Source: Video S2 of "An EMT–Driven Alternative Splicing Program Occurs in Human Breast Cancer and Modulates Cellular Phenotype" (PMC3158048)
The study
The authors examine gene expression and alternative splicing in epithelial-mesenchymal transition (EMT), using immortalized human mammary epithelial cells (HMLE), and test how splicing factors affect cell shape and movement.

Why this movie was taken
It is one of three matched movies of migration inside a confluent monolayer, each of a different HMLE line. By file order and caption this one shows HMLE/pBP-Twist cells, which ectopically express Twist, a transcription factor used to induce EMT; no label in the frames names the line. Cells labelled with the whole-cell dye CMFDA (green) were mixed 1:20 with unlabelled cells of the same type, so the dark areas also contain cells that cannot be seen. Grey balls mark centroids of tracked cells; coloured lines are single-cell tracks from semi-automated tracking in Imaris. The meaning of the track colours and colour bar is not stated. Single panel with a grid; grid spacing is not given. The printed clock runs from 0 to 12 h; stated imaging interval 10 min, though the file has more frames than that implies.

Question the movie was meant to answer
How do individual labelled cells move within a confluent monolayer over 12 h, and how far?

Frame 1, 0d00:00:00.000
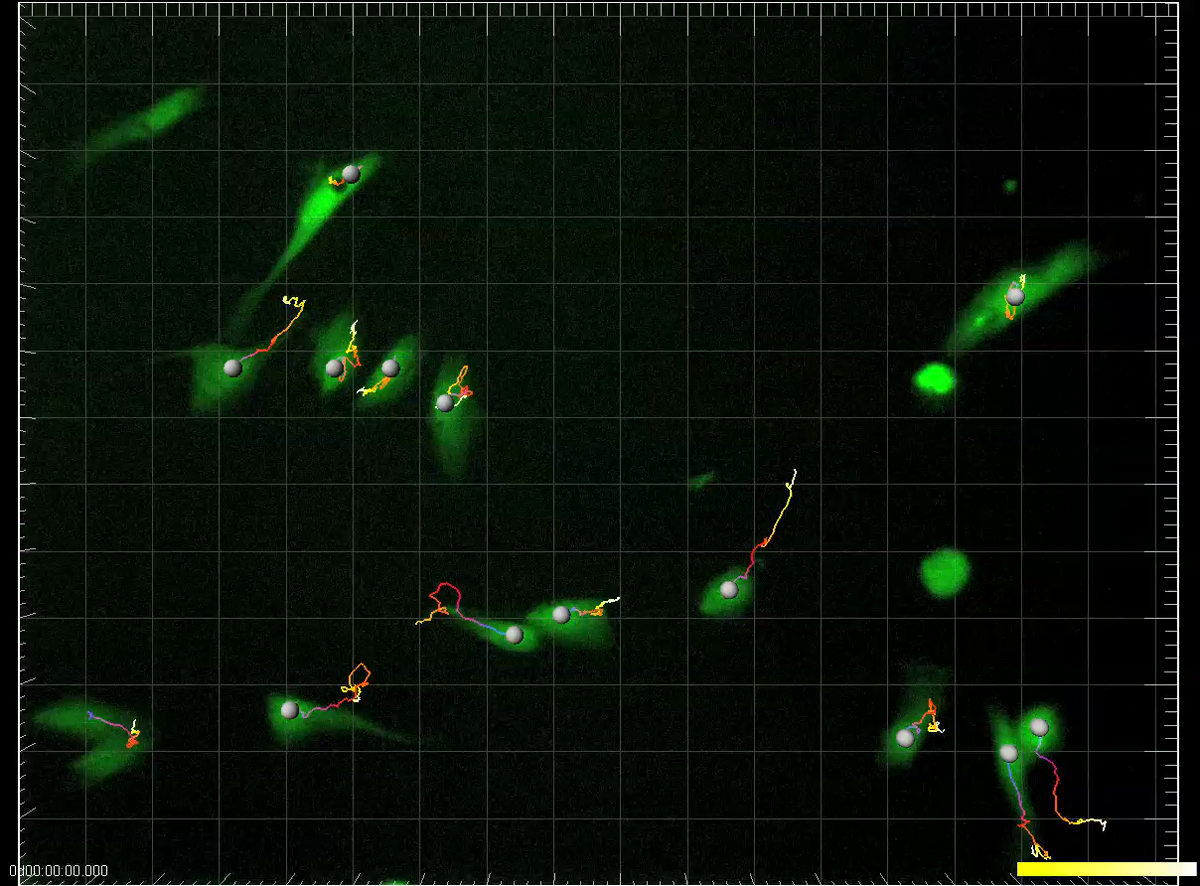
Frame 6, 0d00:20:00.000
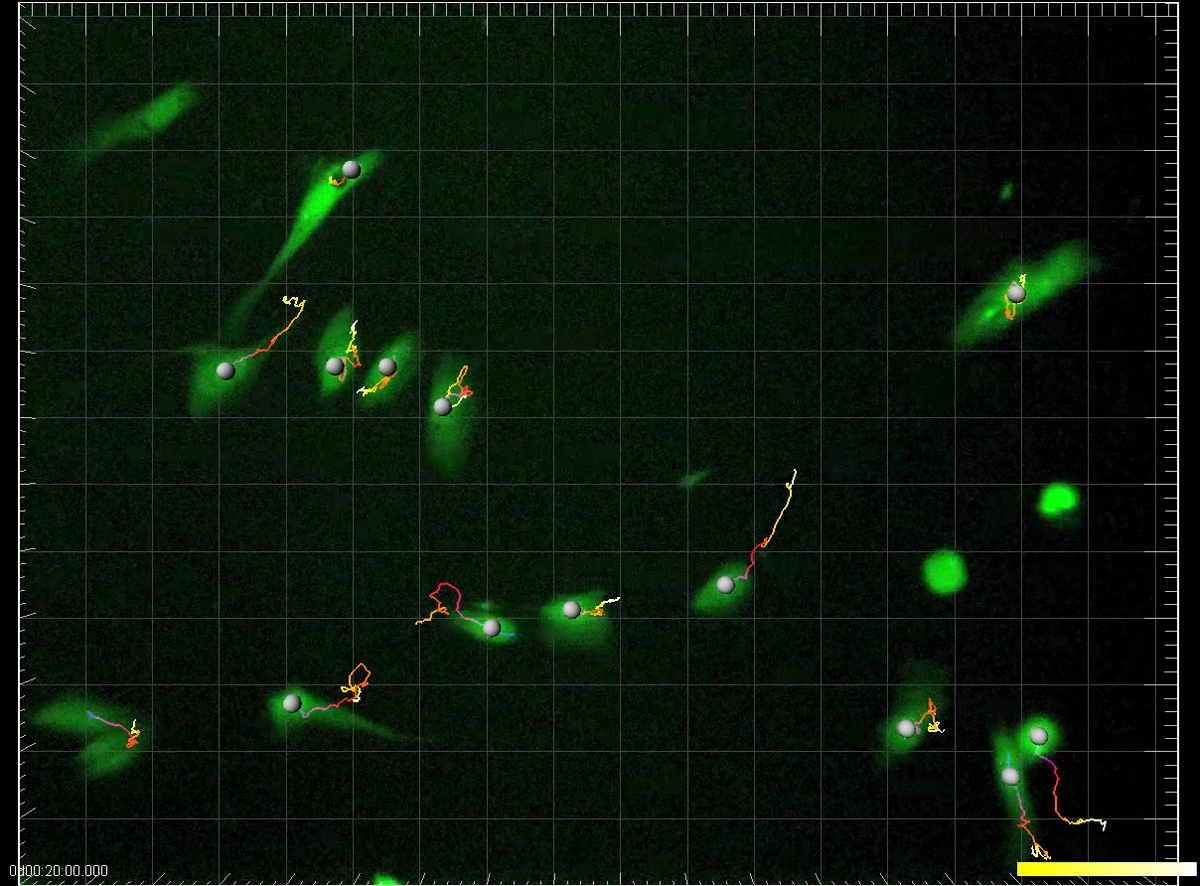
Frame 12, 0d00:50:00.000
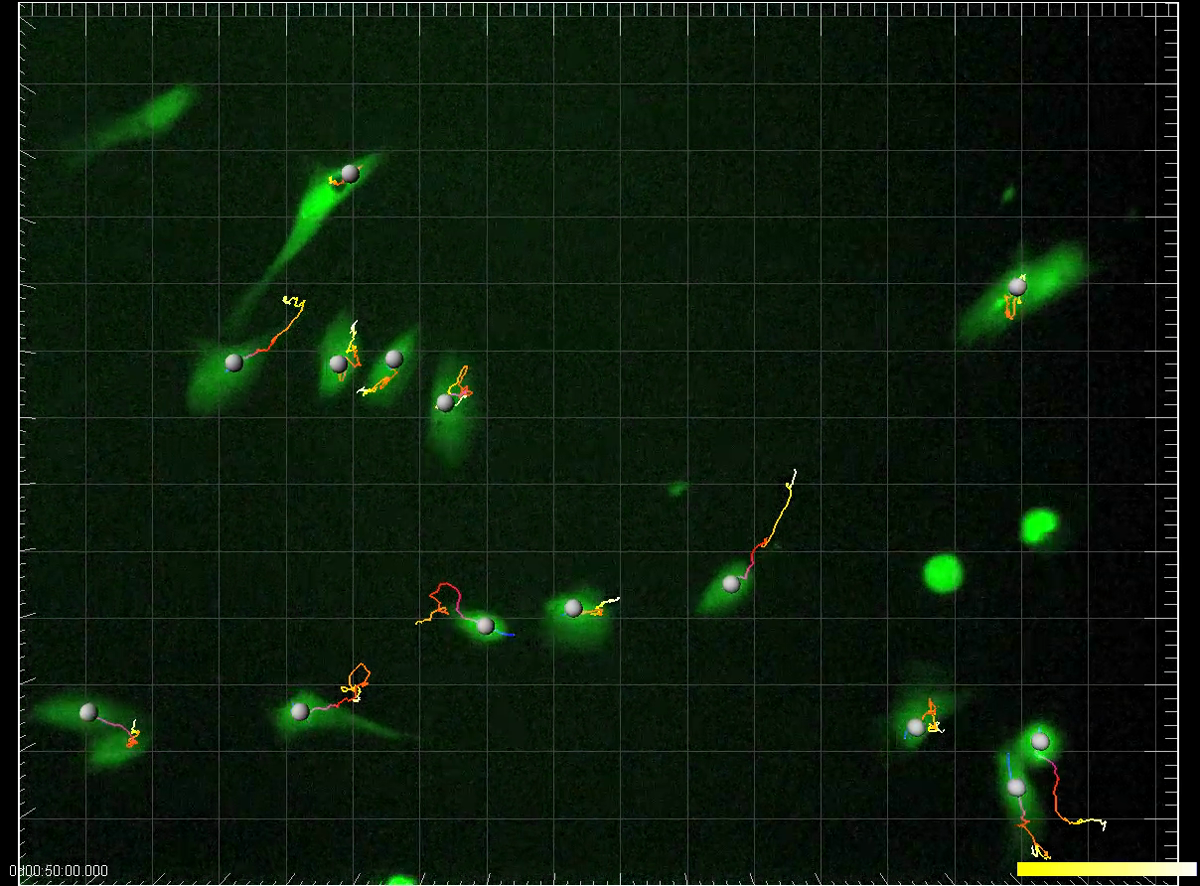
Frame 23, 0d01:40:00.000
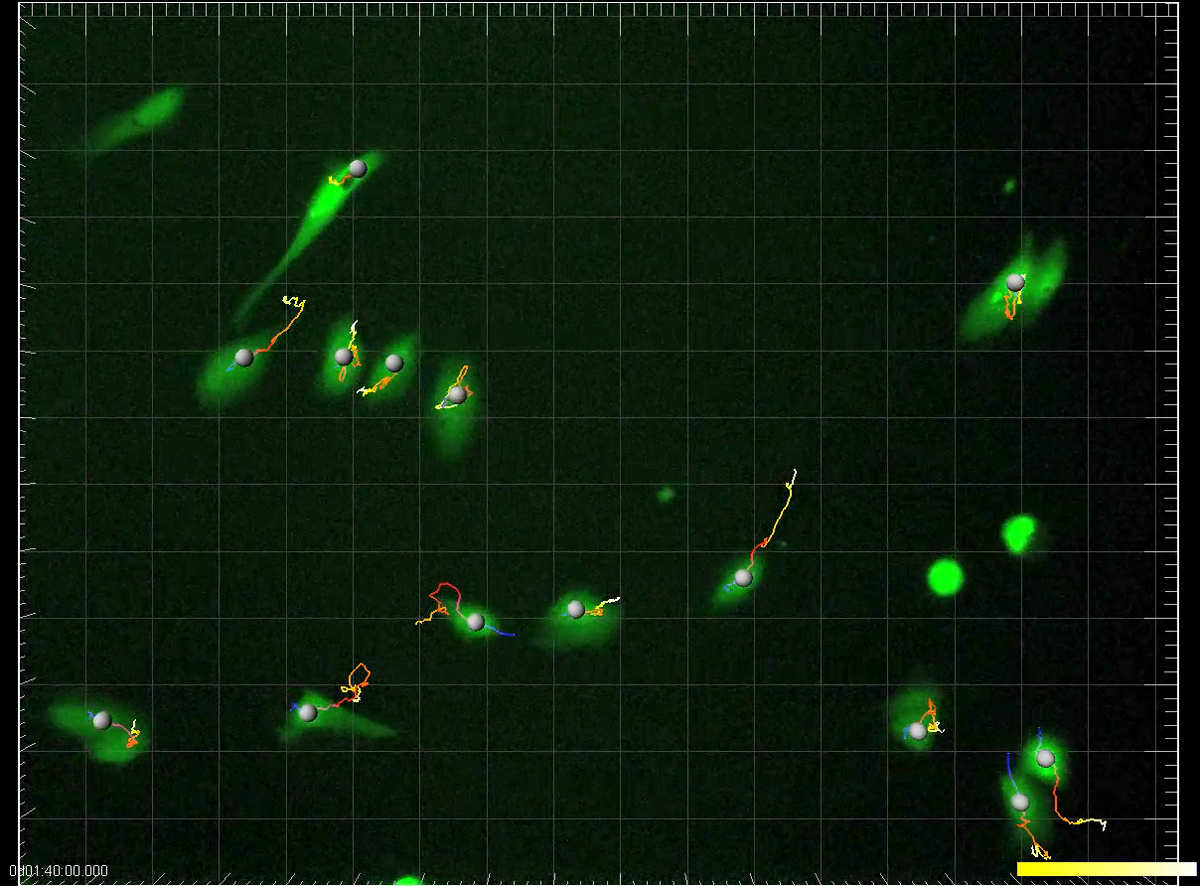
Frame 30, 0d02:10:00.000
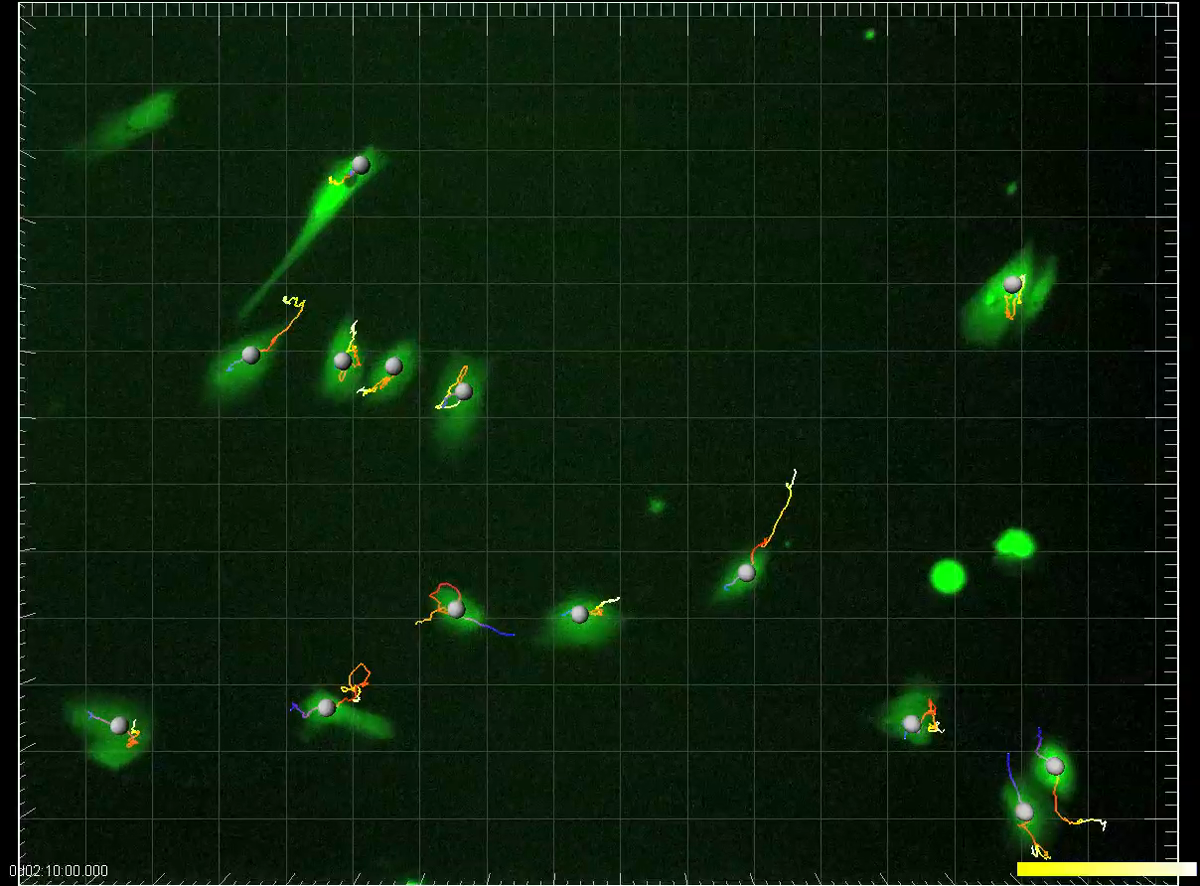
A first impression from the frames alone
Hidden nematic order: cells share a body axis while moving in opposite directions along it. Note 0 says there is no common axis, but many elongated cells lie roughly along one diagonal, from lower left to upper right. Several lower cells (lower-left, middle, slender) start off that axis. By 12 h the partner cell and the re-spread cell have lengthened along it. Travel along it goes both ways: the upper-left edge cell moves down-left, while the long-distance spindle and the cell below the upper-left spindle move up-right. Elongated cells in dense cultures are known to align without a shared polarity. That could reconcile the absence of sheet flow with a real collective order that centroid tracks miss. The number of labelled cells is small, so chance alignment is possible.

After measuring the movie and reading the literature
Crowded Twist cells line up, move both ways
In one field of crowded Twist-expressing breast cells, most scattered labelled cells (11 of 12 elongated ones at 12 h) point roughly lower-left to upper-right without a common direction of travel, which fits ordinary side-by-side packing of elongated cells, occurs at least as strongly in the control movie's tracked cells, and is pictured but not discussed in the paper.

The first reader proposed that crowded Twist cells share a body axis, travel in opposite senses along it, and come onto it over 12 h. What counts against this comes first. Paired cells do not converge on the axis: seven of thirteen end nearer, six farther (p=0.35). Only seven of thirteen tracked cells with real net movement travel along the diagonal, five up-right and two down-left. Alignment is also not peculiar to Twist: in the pBP control, 17 tracked cells are at least as aligned (S=0.73 against 0.60 for 14 Twist cells).

The shared axis itself is there. Of the elongated labelled cells, 10 of 16 lie within 30 degrees of the diagonal at the start and 11 of 12 at the end, with S rising from 0.55 to 0.78 after a dip at about 2 h. One averaged axis per tracked cell gives p=0.0045, but much of this comes from five neighbours at upper left; the other nine reach only p=0.065. Optics are an unlikely cause, since round dead cells stay near-round and the same analysis finds another axis in the control and none in the ESRP1 movie.

Movement has no significant net direction (R=0.34, p=0.23), whereas control cells stream rightward (R=0.80). Over two-hour windows, cells in all three lines tend to move along their own bodies (0.51, 0.52 and 0.33), so this is a general habit of elongated cells.

The simplest account is local side-by-side packing. Near neighbours are best aligned (0.63 under 200 px, about 0.27 beyond), and the paper's own phase-contrast picture shows confluent Twist spindles in curving parallel domains. That this field is one such domain, and that contact causes it, are inferences: unlabelled cells cannot be read here, and an external guide was not tested.

The authors plot short tracks without obvious direction and, in the passages read, do not discuss shared orientation; their actin figures show parallel fibres at single-cell scale. Alignment with back-and-forth movement is established in dense neural progenitors (PMC11923915). What remains is an unreplicated example in another cell type. A possible contrast, polar streaming in the control against two-way drift with Twist, rests on one field per line; phase images of many fields, scored for axis and velocity together, would test it.

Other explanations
1. Chance or clonal clustering: 5 aligned, possibly sister, upper-left cells plus loosely ordered others. For: the other 9 give p=0.065 and collapsing the group gives p 0.003-0.22. Against: pairs over 450 px apart still average cos2 0.28, against 0.07 in S1 and -0.08 in S3, though these pairs reuse the same cells. Probability 0.17.
2. External guide (scratch, seeding or medium flow, dish edge). Not tested: no phase image of this field exists; debris was not tracked. Probability 0.07.
3. Optical, overlay or drift artefact. Against: round dead cells mostly fit AR 1.0-1.3 in the same frames; the same pipeline gives a different axis in S1 and none in S3; opposite movements cannot be stage drift. Probability 0.01.
4. Build-up of order over 12 h: S is higher late than at 2-3 h, but is already 0.55 at frame 1, and paired cells do not converge (p=0.35). Not shown.

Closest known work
Nearest opened: PMC11923915 (keyword passages). Same: dense elongated cells align long axes with neighbours and move back and forth without head or tail. Differs: neural progenitors in dense culture and patterned channels, with much stronger evidence. Left as new here: only the cell type, HMLE-Twist, in one field.
PMC12193095 (opened, keyword passages): states that elongated cells often align long axes (nematic order); a model of field sensing.
PMC11459176, PMC10505199 (abstracts only): nematic or hexatic order in confluent monolayers, model and MDCK.
PMC13274700, PMC13594122 (abstracts only): fibroblast and myoblast sheets as nematics.
PMC11763985 (abstract only): Twist-induced EMT in HMLE, metabolism, not orientation.
Classic fibroblast-alignment papers are remembered but were not found by the searches; a lead only. No paper measuring nematic order in HMLE-Twist cells was found.

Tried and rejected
Unlabelled-cell texture as a test of hidden neighbours: coherence 0.13 in S2 and 0.20 in S3, dominated by codec blocks, grid and halos; discarded. Global-threshold segmentation merged touching cells and picked up edge shading; replaced. One run returned nothing and was rerun with fewer frames. Convergence of off-axis cells: negative. Twist-specific alignment: dropped after the per-cell test found stronger alignment in control tracked cells. Two-way travel counted as 9 up-right and 5 down-left by projection was narrowed to 5 and 2 once displacement had to lie near the axis. Repeated frames do not alter angles.

